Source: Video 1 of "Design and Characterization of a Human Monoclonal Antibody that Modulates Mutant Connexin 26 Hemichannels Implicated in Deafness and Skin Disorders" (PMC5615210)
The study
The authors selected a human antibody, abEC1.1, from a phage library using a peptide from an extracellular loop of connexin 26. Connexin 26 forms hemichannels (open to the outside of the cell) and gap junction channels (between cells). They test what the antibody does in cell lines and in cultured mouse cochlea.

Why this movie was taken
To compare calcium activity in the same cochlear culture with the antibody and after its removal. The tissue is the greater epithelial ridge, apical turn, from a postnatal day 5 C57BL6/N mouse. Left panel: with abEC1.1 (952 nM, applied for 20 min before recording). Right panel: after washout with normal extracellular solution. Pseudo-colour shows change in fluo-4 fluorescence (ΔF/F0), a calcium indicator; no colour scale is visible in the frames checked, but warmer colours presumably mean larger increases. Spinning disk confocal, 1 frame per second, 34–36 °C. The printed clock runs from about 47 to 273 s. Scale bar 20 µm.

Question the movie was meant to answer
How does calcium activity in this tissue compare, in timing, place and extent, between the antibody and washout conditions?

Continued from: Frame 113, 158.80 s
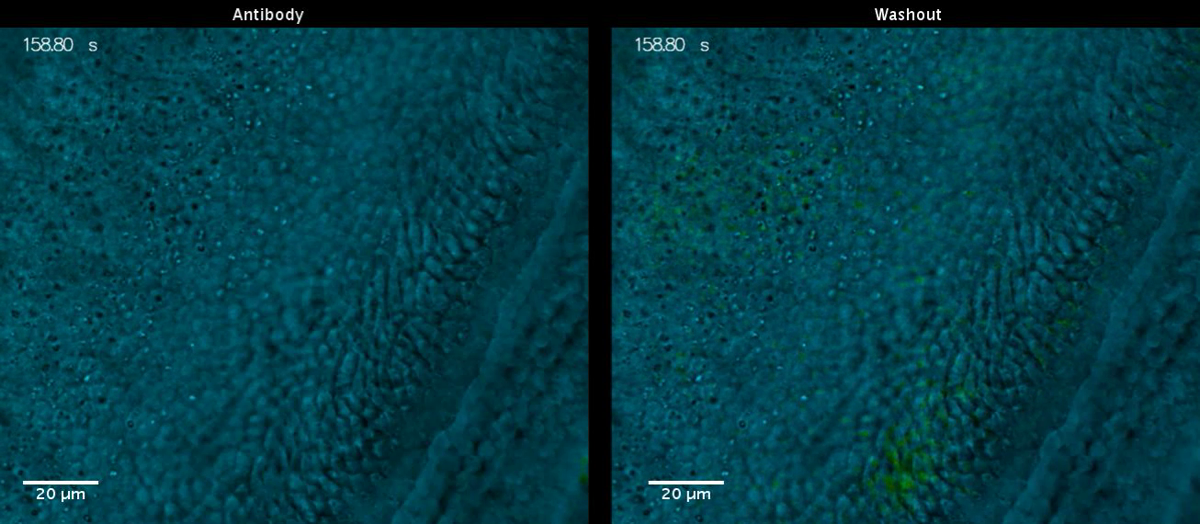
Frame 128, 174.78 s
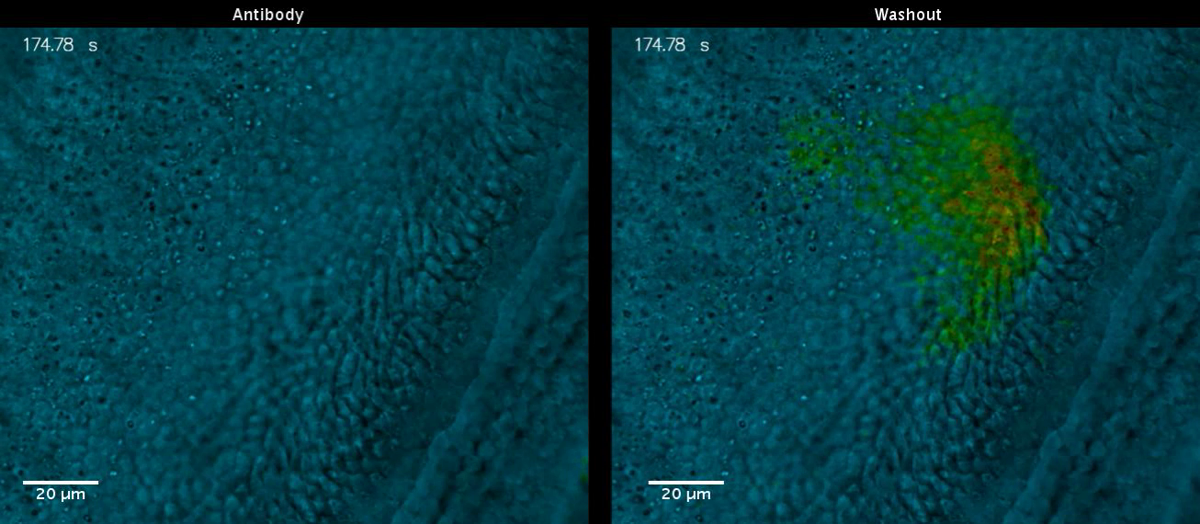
With antibody, the ridge now fires its clearest calcium response so far, so the earlier impression of only weak events was too strong. After a rise a few cells wide at 163 s, a 13 µm focus starts beside the furrow at 167 s. Within 1 s it reaches about 32 by 19 µm with a moderately strong core. It then shrinks and weakens in place, and by 172 s only a trace remains in the same cells. ER release is therefore intact, and neighbours are recruited over a short range, perhaps by residual hemichannels, another ATP route or gap-junctional IP3. Its peak stays below that of the strongest washout responses, and no travelling wave is seen.

After washout, cells around the lingering wave-end patch respond again by 161 s, strongly and across about 40 µm, favouring renewed ATP release; they are near baseline by 165 s. The ridge then looks quiet until about 173 s, a lull longer than most, so matched times alone can mislead. At 174 s three separate patches rise together, and by 175 s they join into a response of roughly 70 by 70 µm, strongest toward the furrow, with arms along and away from it. Such reach within 2 s fits several ATP sources firing nearly together, consistent with restored hemichannel amplification.

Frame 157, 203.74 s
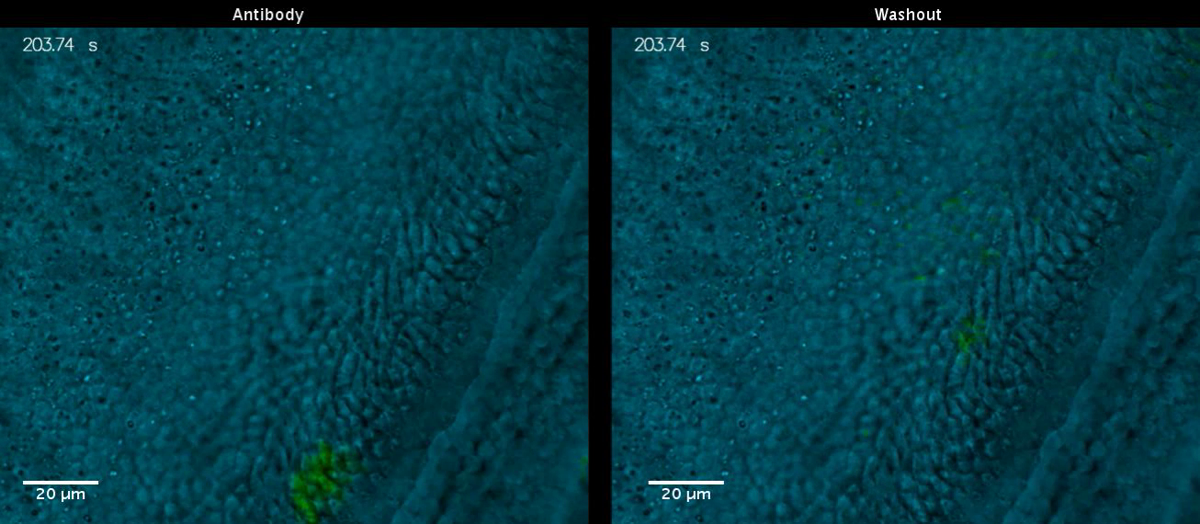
After washout, the large response shifts toward the furrow and along the ridge while cells in its outward arm recover. By 180 s two very strong zones lie about 50 µm apart, joined by weaker calcium, in a response at least 85 µm long. One zone overlaps cells already raised at 175 s; the other lies in tissue the response had not reached. Higher calcium than before in both argues against a simply diluting messenger and favours renewed ATP release, amplified by hemichannels. By 185 s only a patch at the field's edge remains. That edge is strongly raised again at 194 s, while a focus about 19 µm wide near the opposite end, present at 190 s, is gone within 4 s. The central ridge stays near baseline until a tiny rise at 204 s, so washout restores episodic rather than continuous signalling.

With antibody, the ridge appears quiet until 204 s, when a moderate response of at least 17 by 21 µm appears beside the furrow, cut by the field edge. Block is evidently partial, or another release route persists; whether this response will spread is not yet clear.

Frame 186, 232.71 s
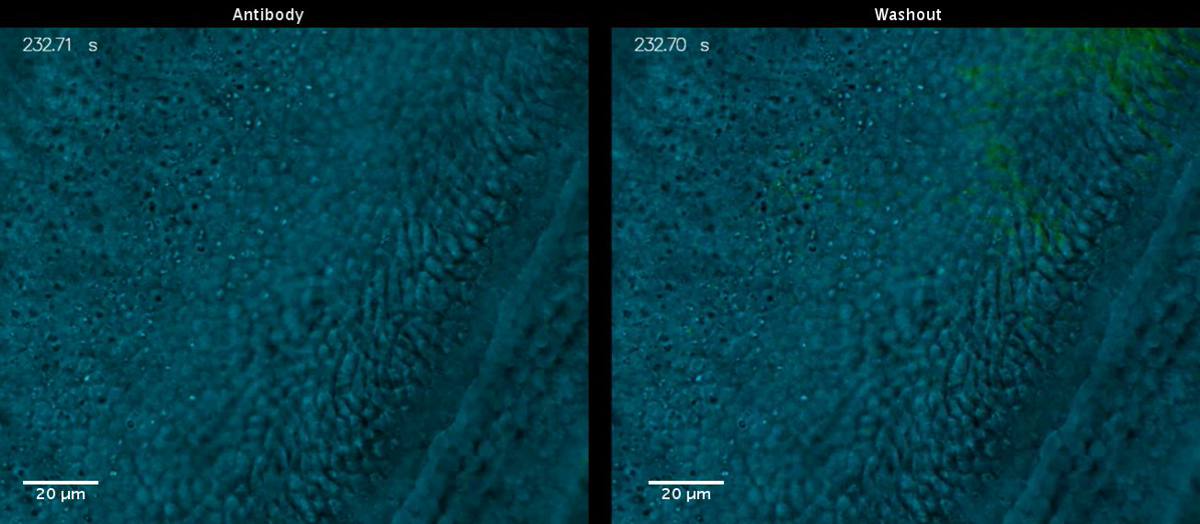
After washout, the ridge builds from weak, local calcium rises to one of its broadest responses. A weak furrow-side band is raised at 204–209 s, fainter at 214 s and about 60 µm long by 218 s, suggesting low-level or repeated stimulation. By 221–222 s part of it is stronger, and at 223 s a small focus starts about 35 µm farther along. This focus becomes very strong within a second and joins the band; at 225–226 s the response is about 85–90 µm long. A weaker front then moves on along the furrow, away from the strong focus, while the cells between recover. By 228 s raised calcium spans at least 110 µm, with an arc away from the furrow around quiet cells. Those quiet cells had peaked about 3 s earlier, so the gap marks recovery behind the front, not cells that cannot respond. Strong calcium returns at the field's edge at 230 s, favouring fresh ATP release; by 233 s only weak traces remain.

With antibody, the furrow-side response reaches about 27 by 16 µm at 205 s and is gone by 208 s. A second response starts near the opposite end of the furrow-side ridge at 219 s, widens from 11 to 16 µm in a second and fades by 222 s. Initiation at several sites therefore survives, but recruitment stays short in range, which fits partial block.

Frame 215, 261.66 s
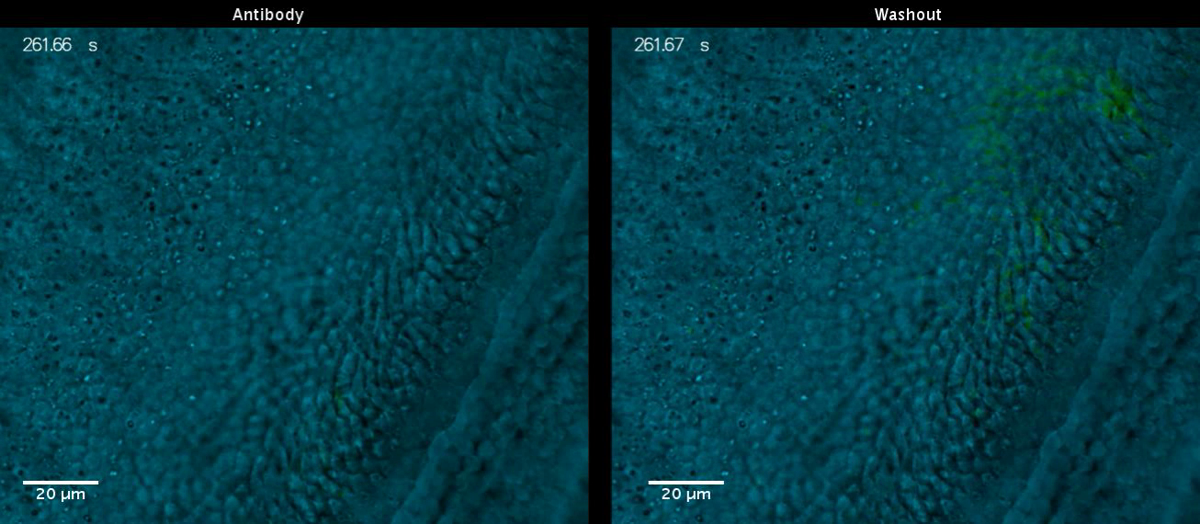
After washout, the ridge fires twice from overlapping ground, with only a brief recovery between. A weak furrow-side band, raised at 242–245 s, is almost gone by 248 s, and the ridge is quiet at 250–252 s. At 253 s a focus about 15 µm wide starts beside the furrow; by 255 s raised calcium covers about 40 by 38 µm, with an arc curving away toward a separate small focus. The cells where it began are by then falling, so the ring surrounds recovered origin cells, as expected for a front leaving briefly refractory tissue behind. This response is fading at 257 s. At 258 s two foci rise within the same ground, and by 259–260 s they fuse over about 55 by 35 µm, stronger than before. The first origin is raised again, about 5 s after its previous peak, favouring fresh ATP release and rapid recovery. An arc again links this zone to the small focus farther along, and by 262 s mainly that focus is left.

With antibody, a moderate furrow-side response appears at 257 s, about 23 by 15 µm, lengthens along the furrow to 31 by 15 µm a second later, and is a trace by 261–262 s. For that moment it exceeds the fading washout activity, but washout is stronger again by 259 s. The antibody-treated cells thus still release calcium and recruit a few neighbours, over a short range and below the strongest washout levels.

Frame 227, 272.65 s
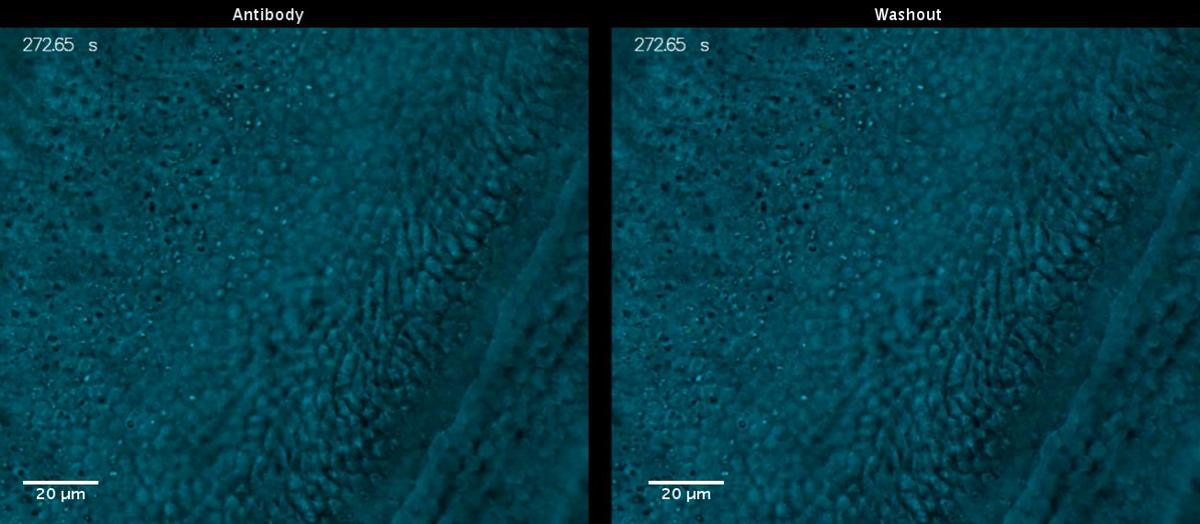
After washout, the last calcium response ends and the ridge goes quiet. By 263.7 s the arc and the first furrow-side zone are near baseline, while the later focus keeps a trace until about 266 s. This focus lies beside the furrow yet outlasts the arc, so the timing and strength of stimulation probably set recovery as much as position does. No clear response follows for about 7 s, a lull like earlier ones that fits episodic ATP release.

With antibody, the remaining trace clears by 263.7 s and no clear response follows.

Both conditions end looking alike, partly because washout activity has run down: its average active area in the last 38 s is about one-fifteenth of that in the first 38 s, though still several times that with antibody. Lasting ATP release may be falling, or dye bleaching and drift in resting fluorescence may lower the measured rises. The contrast therefore rests on the whole recording: frequent, often broad or travelling responses after washout, against fewer, short-range ones with antibody. That supports partial, reversible block of connexin hemichannels that amplify ATP signalling. The antibody also blocks human connexin 30 hemichannels in cell lines (PMC6584803), so connexin 26 alone cannot be credited. In the same study's dye-injection recording, dye still passes between neighbouring cells after 4 h with antibody, which argues against a general gap-junction block. ATP release was not measured here, and without a pre-antibody recording, drift or a wash effect remains possible.

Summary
The greater epithelial ridge is a sheet of coupled supporting cells. In other work, these cells release ATP through connexin hemichannels; ATP receptors on neighbours then trigger IP3-driven calcium release, which further ATP release and gap-junctional IP3 can spread (PMC3408374). After washout, the ridge signals in episodes from shifting sites. Two multicellular domains are raised at 47 s, and waves run along the furrow at 52–57, 84–90 and 150–155 s. Responses reach about 100 µm or more at 119–122, 153 and 228 s, and another covers about 70 by 70 µm at 175 s. The same ground can fire again within about 3–5 s, as at 121–124 and 258–260 s. Each response clears within seconds, lulls separate episodes, and activity declines strongly over the recording. With antibody, the ridge stays mostly at baseline, with small rises at 52, 57, 116 and 163 s, a faint edge rise at 106 s, a larger one far from the furrow at 73 s, and furrow-side responses at 168, 204, 219 and 257 s. Calcium release therefore survives, while recruitment of neighbours is rarer and shorter in range.

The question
With antibody, calcium responses are fewer, smaller and brief, spreading up to about 45 µm within the field with no wave running along the ridge; after washout they are frequent, often broad and sometimes travelling. Both conditions use the furrow-side ridge and tissue farther away. The 52, 84, 124 and 150 s frames show the contrast; 73, 168, 204, 219 and 257 s show that suppression is incomplete, and 170 and 273 s show that matched moments can mislead. The contrast is largest early and shrinks as washout activity runs down, though it remains. The movie answers the descriptive comparison clearly for this culture, but the mechanism only partly. Partial, reversible hemichannel block is the likeliest reading. The antibody also blocks human connexin 30 hemichannels in cell lines (PMC6584803), so connexin 26 need not act alone, and the study's dye-injection recording argues against a general loss of gap-junction coupling. ATP release was not measured, and one culture without a pre-antibody recording or control antibody cannot exclude drift or a wash effect.

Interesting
First, antibody-treated cells still raise calcium moderately, best at 168 s, but never to the level of the strongest washout responses, so hemichannels may support amplitude as well as range and frequency. I am moderately sure, as events are few. Imaging ATP with a sensor while uncaging IP3 in one cell, with and without antibody, would separate release from propagation.

Second, washout arcs surround quiet furrow-side cells. At 228 s those cells had peaked 3 s earlier, and at 255 s they include the recovered origin, so the gaps mostly mark recovery behind a front. I am fairly sure of this for those two; at 262 s the cause is less clear. Repeated local ATP puffs, with ER calcium imaging, would measure the refractory time.

Third, calcium rises again in cells that have not fully recovered (121–124 and 155–156 s), with the peak moving backward, suggesting a second ATP pulse and short refractoriness. I am fairly sure of the pattern but unsure of its cause. Faster imaging with an ATP sensor, plus apyrase to degrade extracellular ATP, would test it.

